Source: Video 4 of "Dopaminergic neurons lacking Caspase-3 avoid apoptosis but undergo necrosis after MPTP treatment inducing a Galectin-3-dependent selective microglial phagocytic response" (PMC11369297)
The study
The authors ask how dopaminergic neurons die after a Parkinson's-related toxin when caspases are missing or blocked, and how microglia respond. For the cell culture part, rat dopaminergic N27 cells were treated for 24 h with MPP+ (the active metabolite of the toxin MPTP), with or without the pan-caspase inhibitor zVAD-fmk, and then added to mouse BV2 microglial cells.

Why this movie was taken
It is one of two live-cell examples from the phagocytosis assay. Green is CFSE, loaded into the N27 cells before mixing; red is MitoTracker, used to define cytoplasm; blue is Hoechst (nuclei). BV2 cells are identified by having CFSE-negative nuclei. Single panel, 40X objective, 37 °C, Operetta CLS system. Co-cultures were followed for up to 6 h, but this is a shorter excerpt of 11 frames; the frame interval is not given. The BV2 genotype (wild-type or galectin-3 knockout, with or without added galectin-3) and the N27 treatment in this clip are not stated.

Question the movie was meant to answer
How do a BV2 cell and CFSE-labelled N27 material behave towards each other over time, and what becomes of the green-labelled material?

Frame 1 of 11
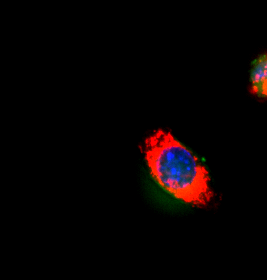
The movie films a meeting between a microglial cell and neuron-derived material. N27 proteins carry covalently bound CFSE, so the label follows neuronal material even if the cell breaks apart or is eaten. Microglia generally recognise dying cells by surface signals such as exposed phosphatidylserine, directly or through bridging opsonins. They then extend actin-driven membrane around the target and degrade it in phagolysosomes. Galectin-3 is the candidate modulator here: in other work it opsonises stressed neuron-like cells for BV2 uptake through MerTK [PMC5458330]. The test is whether a BV2 cell captures, keeps or ignores what N27 cells release.

At the start, the central cell is probably BV2. Its nucleus is round and intact, with the bright Hoechst-stained chromocentres typical of mouse cells. Dense MitoTracker-labelled cytoplasm extends towards both ends of the cell, suggesting polarised mitochondria and a living, spread cell. A broad, roughly circular CFSE haze, about as wide as the nucleus is long, covers the nucleus and spills past one flank. It is probably a rounded N27 cell out of focus above the BV2 cell, so the tint over the nucleus is most likely borrowed light and does not argue against the BV2 call. A small CFSE-rich particle sits at the opposite margin beside the nucleus, perhaps neuronal debris; contact is plausible, but uptake is not shown. A neighbour cut off by the field edge carries CFSE within a scalloped outline and clumped MitoTracker, fitting a stressed N27 cell, though its treatment and fate are unknown.

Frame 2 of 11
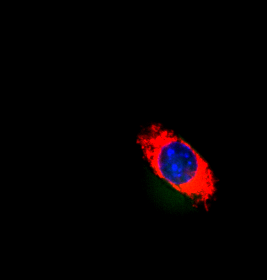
The BV2 cell has not visibly kept the neuronal particle. The CFSE-rich speck is gone from its margin, and no matching spot appears in its cytoplasm. The particle probably detached or left the focal plane. Uptake remains possible, since dense MitoTracker signal could hide a small phagosome, but covalently bound CFSE should usually outlast engulfment itself. The rounded CFSE-positive neighbour has also left the field while the BV2 cell barely moved, which fits a poorly attached cell drifting or moving away rather than being eaten.

The BV2 cell meanwhile stays spread and remodels its ends: mitochondria rearrange at both poles, and a thin MitoTracker-labelled strand now reaches out from one, probably mitochondria carried along microtubules into a fine process. Its nucleus keeps its chromocentre pattern. The round CFSE haze still lies across the cell in almost the same place but at about half its earlier brightness. A floating N27 cell that has moved farther from the focal plane would explain that, including the weaker tint over the nucleus; dye passing into the microglial cell would not give a circular haze that ignores the cell's outline.

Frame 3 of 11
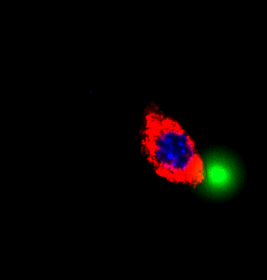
A strongly CFSE-labelled N27 body now lies against one pole of the BV2 cell, so the microglial cell has a clearer potential target. The body is round, with a bright core, a smooth halo and a very faint, blurred Hoechst patch inside it. It is therefore probably a whole rounded N27 cell with its nucleus, still above the focal plane but nearer to it, drifting in rather than being pulled in. It may well be the cell whose haze lay over the BV2 cell before, since that haze has now gone, though the identity can't be proved across a gap of unknown length. CFSE overlaps the nearest MitoTracker-rich cytoplasm as a smooth gradient without a discrete vesicle, so this is more likely the body's out-of-focus light than ingested protein.

The BV2 cell has shortened and withdrawn its fine mitochondrial strand at that pole, while the opposite end tapers outward. No cup is visible, though MitoTracker would miss a thin actin-rich one. Its nucleus carries no CFSE now that nothing lies over it, which fits the tint having been stray light and firms up the BV2 identity.

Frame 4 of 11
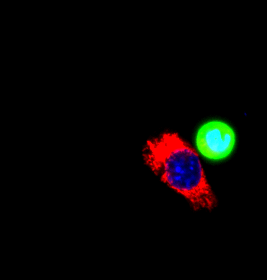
The neuronal target now resolves as a whole rounded N27 cell, probably settled onto the BV2 cell's focal plane. It is slightly narrower than the BV2 nucleus is long, and its sharp, CFSE-filled outline suggests a largely intact membrane; the label is too bright to show whether it is evenly spread inside. Its single nucleus is compact and deeply notched but not broken into pieces, so classical apoptotic fragmentation is not evident. That could fit a stressed or caspase-independent dying cell, but simple detachment would also round it up, and brightness may hide chromatin detail. MitoTracker is faint and mostly diffuse, with brighter patches on the side facing the BV2 cell, suggesting few polarised mitochondria, or just weak staining.

If this is the same body, it has shifted from the BV2 pole to the flank beside the nucleus while the BV2 cell moved a shorter way in another direction, so it was not firmly held. The BV2 cell has re-extended its mitochondria-filled pole into the space the N27 body left rather than around the N27 cell. The two cells are touching or nearly so, with no visible cup. The earlier CFSE gradient in BV2 cytoplasm has vanished, supporting stray light over uptake.

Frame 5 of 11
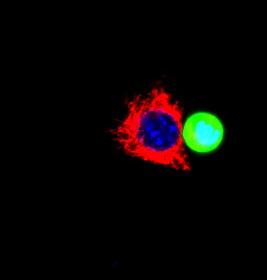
The BV2 cell keeps contact with the same N27 cell while reorganising its own shape, so this now looks more like a sustained encounter than a chance brush. The microglial body has moved farther than the neuron and swung round to sit squarely beside it. The N27 cell shifted a shorter way in the same general direction, which fits adhesive tethering, though drift of a loose cell could do the same.

The BV2 cell has gone from two-ended to broadly spread. Its mitochondria now fan around the nucleus as separate strands, and the nucleus looks wider, probably because the cell has flattened. One short mitochondria-rich lobe extends beside the target, but most extensions point elsewhere, so this is not clearly a phagocytic cup.

The N27 cell keeps its size and sharp CFSE-filled outline, with no CFSE visible in BV2 cytoplasm: neither engulfment nor nibbling is evident. Its compact nucleus shows an additional notch, from further lobulation or simply rotation.

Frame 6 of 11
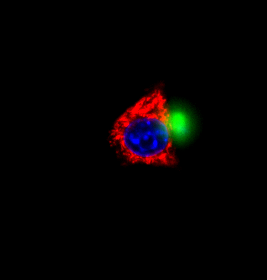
The N27 cell has moved closer to the BV2 cell and probably lifted onto its sloping upper edge. Its CFSE outline and notched nucleus have blurred together, with a bright core and soft halo like those it probably had before it came into focus. That fits a rounded cell leaving the focal plane better than rupture, although some loss of contents can't be excluded. The centre-to-centre gap has narrowed by about a quarter. The two cells did not move in step: the neuron travelled about twice as far as the BV2 nucleus and at a clear angle to it. This fits an N27 cell shifting over the BV2 surface, by loose adhesion, actomyosin pulling or passive rolling, and is weaker evidence for firm tethering than simply its staying close for a third frame.

The BV2 cell has drawn in its fan of mitochondria and become more compact, with a straight margin away from the target that suggests contractile tension. Two mitochondria-rich corners now flank the contact, which could be early embracing or simply its angular shape. CFSE overlaps the nearby mitochondria and nuclear edge as a smooth gradient, so it is probably light from the N27 cell overhead. Capture remains possible, but uptake is not shown.

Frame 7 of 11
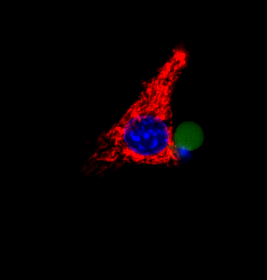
The N27 cell now appears broken into parts, with CFSE at least threefold below its earlier saturated level. A smooth, featureless CFSE-labelled sphere lies next to a small, blurred Hoechst-labelled body and a patch of fainter CFSE, which touch the BV2 corner. The sphere is only about 70% as wide as the intact cell was and holds no Hoechst or MitoTracker signal. It is therefore probably a large bleb of cytosol shed from, or still joined to, the nucleus-bearing remnant, rather than a whole cell swollen like a balloon. Membrane leakage would explain the diluted label. Blebbing with loss of contents fits late apoptosis, secondary necrosis or another lytic death, so the pathway is not identified. A different N27 corpse could also have drifted in, because the frames are too far apart to follow one loose cell with certainty.

The BV2 cell has not engulfed it. CFSE has cleared from over its nucleus, supporting stray light earlier. The nucleus has hardly moved, and the cell has stretched a long, mitochondria-packed process away from the target and spread out on the other side, so the earlier "early embrace" reading weakens. Only the corner beside the N27 Hoechst body, with its CFSE patch, remains a candidate uptake site.

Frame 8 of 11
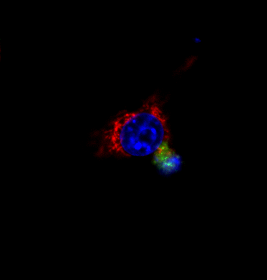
The N27 corpse now lies as a compact, granular remnant against the BV2 cell, the strongest sign of capture so far. Its smooth CFSE bleb has gone, probably burst, detached or out of focus. CFSE now sits in grains beside and over a Hoechst mass that has come into better focus. The retained grains fit proteins trapped in collapsed cytoplasm and organelles.

The remnant occupies the candidate uptake corner, with CFSE reaching the BV2 nuclear edge and MitoTracker spread through it, partly as puncta. Those mitochondria could belong to either cell, and no BV2 cytoplasm visibly encloses the Hoechst mass, so firm attachment or partial uptake both fit.

BV2 mitochondria look sparser and the long process shows only as faint traces, but this is probably a focal plane through mid-nucleus. The nucleus is cut sharply with no mitochondria over it, and a faint trace still marks where the far end of the process lay. Retraction or mitochondrial loss is therefore not supported. The nucleus keeps distinct chromocentres, with no sign of death.

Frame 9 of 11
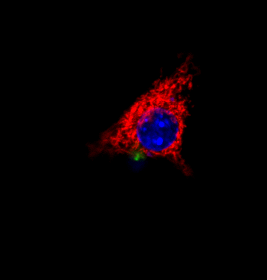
The BV2 cell still holds N27 material, but only a small CFSE-rich focus with a fainter halo remains in view at its margin, and the remnant's Hoechst mass has faded to a haze just outside the mitochondria-rich zone. If this is the same remnant, it has shifted about a quarter-turn around the nucleus while staying equally close to it, partly because the nucleus itself moved the opposite way. Rolling, or transport on a mobile membrane, could do that, and part may have detached. Nearly half of the CFSE signal overlaps MitoTracker-labelled BV2 cytoplasm while the Hoechst haze hardly does, so nibbling or a phagosome at the margin is possible, but complete engulfment is not shown.

The BV2 mitochondrial network is again dense and reaches into three extensions, one where the remnant had been, and some mitochondria now lie over the nucleus. That fits a different focal plane, probably a lower one. Such a shift could likewise dim the remnant, so its faded signal is not evidence of digestion. Two small Hoechst-labelled specks, one amid the mitochondria and one beside the nucleus, could be ingested neuronal DNA, micronuclei or surface debris; neither carries visible CFSE. Similar specks have lain free in the medium in earlier frames, so debris is a fair explanation.

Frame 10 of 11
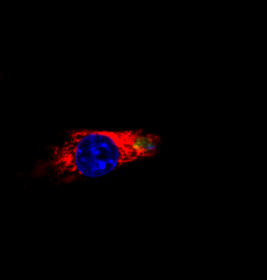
The BV2 cell has probably internalised the CFSE-labelled remnant, the strongest evidence for uptake so far. The neuronal material no longer sits at the margin: it forms a patchy, roughly rounded domain within one cytoplasmic pole, with almost all of its CFSE now overlapping MitoTracker-labelled cytoplasm. That fits a phagosome holding partly broken-down debris, and the remnant shares a focal plane with the sharply cut mid-nucleus. Without depth information the cell could still be draped over or around it.

The BV2 cell has also become elongated, and its nucleus has travelled about one and a half nuclear diameters, well past the remnant, which itself shifted little. The debris therefore now lies in what is probably the trailing pole, so cell movement, more than transport of the remnant, explains this change of position.

The brightest CFSE focus is weaker, but total CFSE in view is no lower than in the previous frame, so neither acidification, which weakens fluorescein emission, nor loss of material is indicated. A small Hoechst-labelled speck with a faint surrounding haze borders the CFSE domain towards the tip, probably residual neuronal DNA partly out of focus. Digestion remains unproven.

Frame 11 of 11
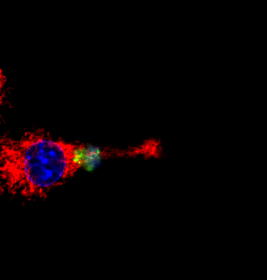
The BV2 cell is migrating and carrying the N27 remnant with it, which shows firm capture. Nucleus and remnant have moved about the same distance, a little over one nuclear diameter, in the same direction, while the tip of the trailing pole has stayed nearly in place, joined to the body by a thin, mitochondria-containing tail. Rear adhesions probably still hold that tip while actomyosin pulls the body forward. Drifting debris would not keep pace like this, and the fixed tip argues against a shift of the whole field, so the remnant is either inside the cell or tightly bound to it.

The remnant now shows bright CFSE grains among the mitochondria near the nucleus, probably in phagosomes, beside a larger, hazy Hoechst- and CFSE-labelled body at the tail's base. Most of that body overlaps MitoTracker, but part bulges past the labelled margin, so it may be in a protruding phagosome or still partly outside. Both labels are much brighter than in the previous frame, with CFSE back to about the level of the granular remnant when it first appeared. Focus therefore probably caused the dim interval, and no lasting loss of CFSE from the remnant is evident. By the end, neuronal material is retained, with partial uptake likely but complete engulfment and digestion unproven.

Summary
Microglia are known to capture dying neurons by adhering to their surface, then wrapping membrane around them. Covalently bound CFSE lets N27 protein be followed through this process. The frame interval is not given, so times are frame numbers.

In frames 1-2 a round CFSE haze lies across the BV2 cell, probably an N27 cell floating above focus, and a small CFSE speck at the BV2 margin disappears without visible uptake. In frame 3 a CFSE-rich body with a blurred nucleus lies at one BV2 pole, and in frame 4 a sharply focused, rounded N27 cell with a compact, notched nucleus lies against or very near the BV2 flank. Through frames 5-6 it stays close and the gap narrows, though the two cells do not move in step. In frame 7 the neuronal material is a dim, nucleus-free CFSE sphere, smaller than the intact cell and probably a bleb, beside a Hoechst-labelled remnant. In frame 8 the remnant is compact and granular. In frame 9 only a small CFSE focus and hazy Hoechst signal are visible at the BV2 margin, probably because of focus. In frames 10-11 the remnant lies among BV2 mitochondria and then travels with the cell, which trails a thin tail. The BV2 nucleus remains intact throughout.

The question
The movie answers this partly. The BV2 cell meets a whole N27 cell (frames 4-6), is next seen beside a broken-down one (7-8), and retains some of its material (9-11). That these are one and the same N27 cell is likely but not proved, because loose N27 cells can shift between frames. Frame 11 gives the best evidence for capture: remnant and nucleus have moved together since frame 10 while the tail tip stayed put. Partial uptake is likely, because almost all the CFSE overlaps MitoTracker-labelled cytoplasm in frames 10-11, but a Hoechst- and CFSE-labelled body still partly bulges from the tail's base. Without depth or a membrane marker, complete engulfment is not shown. The large CFSE loss accompanies breakdown, between frames 5 and 7, before any sign of uptake, so leakage or detachment explains it better than digestion. The remnant's CFSE is about as bright in frame 11 as in frame 8, so no digestion is evident. Unstated genotype and treatment prevent any conclusion about galectin-3.

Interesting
1. The N27 cell looks intact at first clear contact and has collapsed by frames 7-8. The BV2 cell might hasten its death, as when microglia kill stressed but viable neurons by eating them, or it may have been dying already. Low confidence. Image N27 cells with a membrane-impermeant dye and annexin V, with and without BV2 cells or phagocytosis blockers.

2. CFSE-labelled material lies nearer the BV2 nucleus than the Hoechst-labelled body in every frame from 8 to 11, even as the remnant turns around the nucleus and is carried along. The microglial cell may take up cytoplasmic fragments before the bulky nucleus, or may merely be gripping a ruptured corpse by one end. Good confidence in the separation, low in the mechanism. Test with confocal stacks, a BV2 membrane reporter and LAMP1 or pH-sensitive labels.

3. A MitoTracker-rich cluster sits at the end of the trailing tail (frame 11). The mitochondria may supply a slowly retracting, cargo-laden rear, or may be left behind; some migrating cells shed damaged mitochondria in migrasomes [PMC9786993]. Moderate confidence that they belong to BV2, low that they are shed. Follow longer with BV2-specific mitochondrial and membrane reporters, comparing cells with and without cargo.

